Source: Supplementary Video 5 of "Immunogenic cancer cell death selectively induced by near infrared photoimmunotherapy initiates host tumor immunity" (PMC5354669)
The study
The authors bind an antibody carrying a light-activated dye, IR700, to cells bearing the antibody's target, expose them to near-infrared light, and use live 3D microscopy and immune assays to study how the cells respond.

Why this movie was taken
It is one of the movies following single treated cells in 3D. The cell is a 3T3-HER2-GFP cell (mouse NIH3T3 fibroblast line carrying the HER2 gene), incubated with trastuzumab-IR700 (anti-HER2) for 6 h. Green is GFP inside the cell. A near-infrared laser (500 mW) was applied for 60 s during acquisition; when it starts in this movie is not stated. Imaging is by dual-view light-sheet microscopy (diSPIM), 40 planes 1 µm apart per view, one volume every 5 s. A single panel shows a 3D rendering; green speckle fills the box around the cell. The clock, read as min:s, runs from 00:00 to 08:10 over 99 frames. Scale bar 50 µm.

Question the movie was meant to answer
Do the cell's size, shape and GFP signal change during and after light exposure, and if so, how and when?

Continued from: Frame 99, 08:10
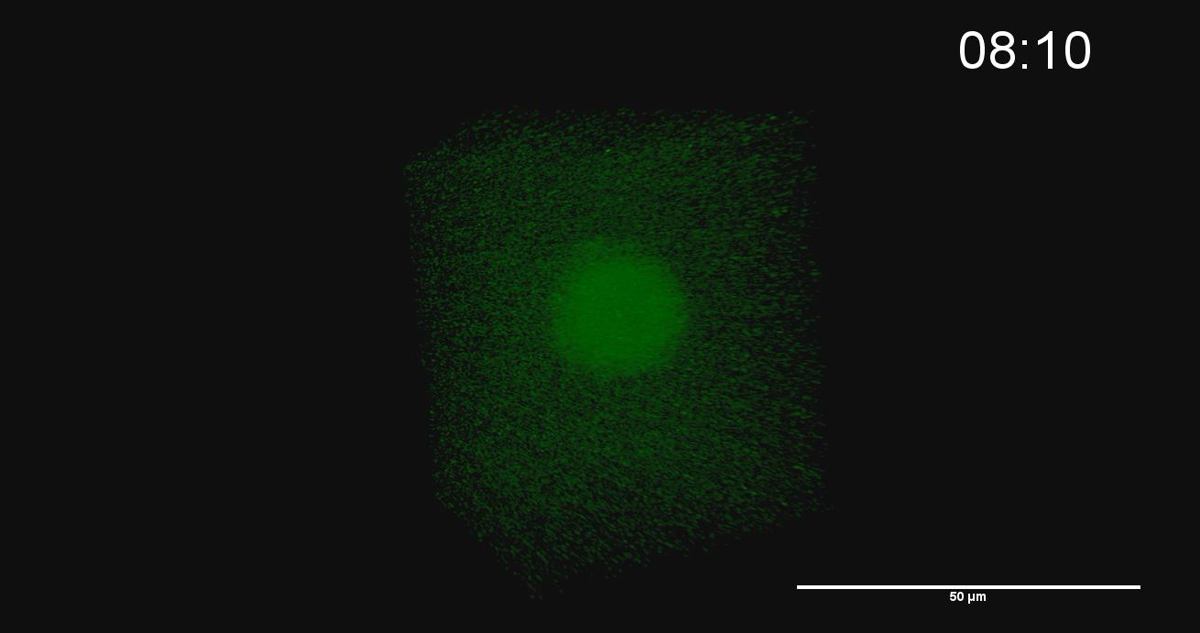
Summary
A living fibroblast keeps its volume by pumping ions against the osmotic pull of trapped proteins, while its actin cortex holds its shape. GFP reports the space the cell fills and whether its membrane retains protein. At 00:00-00:15 the cell is smooth, evenly filled and just under 20 µm across. A glow from about 00:20 to 01:20, probably stray near-infrared light, marks the likely exposure and hides the cell. It emerges whole but already about 21-21.5 µm across, roughly 25-30% larger in volume.

Smooth swelling continues, and blebs appear from 01:40. By 03:30 five blebs, the largest about 11 µm, surround a body about 23 µm tall. IR700 damage probably lets in ions and then water, lifting membrane from the cortex. One bleb is lost at 04:00-04:15 with a faint GFP plume, probably by rupture, and the body shrinks abruptly with it. The others shrink and fade as they probably leak, and the last loses its remaining GFP within about 10 s by 06:55. At 08:10 a soft-edged body of about 20 µm remains, its centre about half as bright as at the start; whether it is alive is unresolved.

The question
The movie answers partly: clearly for changes after light, and only by its outcome for those during it. The cell is unreadable from 00:25 to 01:15, and the body-like pattern seen then lies about 25 µm from the cell, so it gives no size or shape. Because the cell is larger at 01:20 than at 00:15, it must have begun to swell while hidden, with no rupture or bleb by 01:25. Size and shape then change plainly: blebs from 01:40, largest extent at about 03:45-04:00, bleb loss and body shrinkage at 04:00-04:15, and return to a rounded body by 08:10. GFP falls first mainly as the cell swells, which fits dilution, then as it shrinks, which fits leakage. The study's untreated, unlit cell neither swells nor dims over a similar time, and a second treated, illuminated cell swells without bursting. With one cell per condition, and no control for light or for conjugate alone in these fluorescence movies, this supports IR700 damage as the cause but does not prove it.

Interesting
1. Swelling comes before blebs, and the blebs then enlarge for over 90 s without retracting, longer than the 10-30 s expansion of ordinary blebs (PMC4632591). Their membrane may fail to rebuild a contractile cortex, perhaps through ATP loss or cortical damage. The lack of retraction is clear; the cause is a guess. Imaging labelled actin and myosin, with ATP sensors and osmotic protectants, would separate cortical failure from excess pressure.

2. One bleb vanishes with a plume while the body loses very roughly a fifth of its volume or more but only a few percent of its GFP brightness. Pressure may have driven whole cytoplasm out through a tear near the neck until the tear closed or the pressure was spent. I am fairly confident of rupture, less so of how it stopped. Photobleaching GFP in one bleb would test whether the body refills it; removing calcium would test resealing.

3. The blebs lose GFP before the body, and the body's centre stays brightest. Bleb membrane may be leakier, or some GFP may be bound or held in the nucleus. The difference is visible, though small structures fade sooner; the explanation is uncertain. A nuclear marker, an impermeant dye and an illuminated cell without conjugate would help.

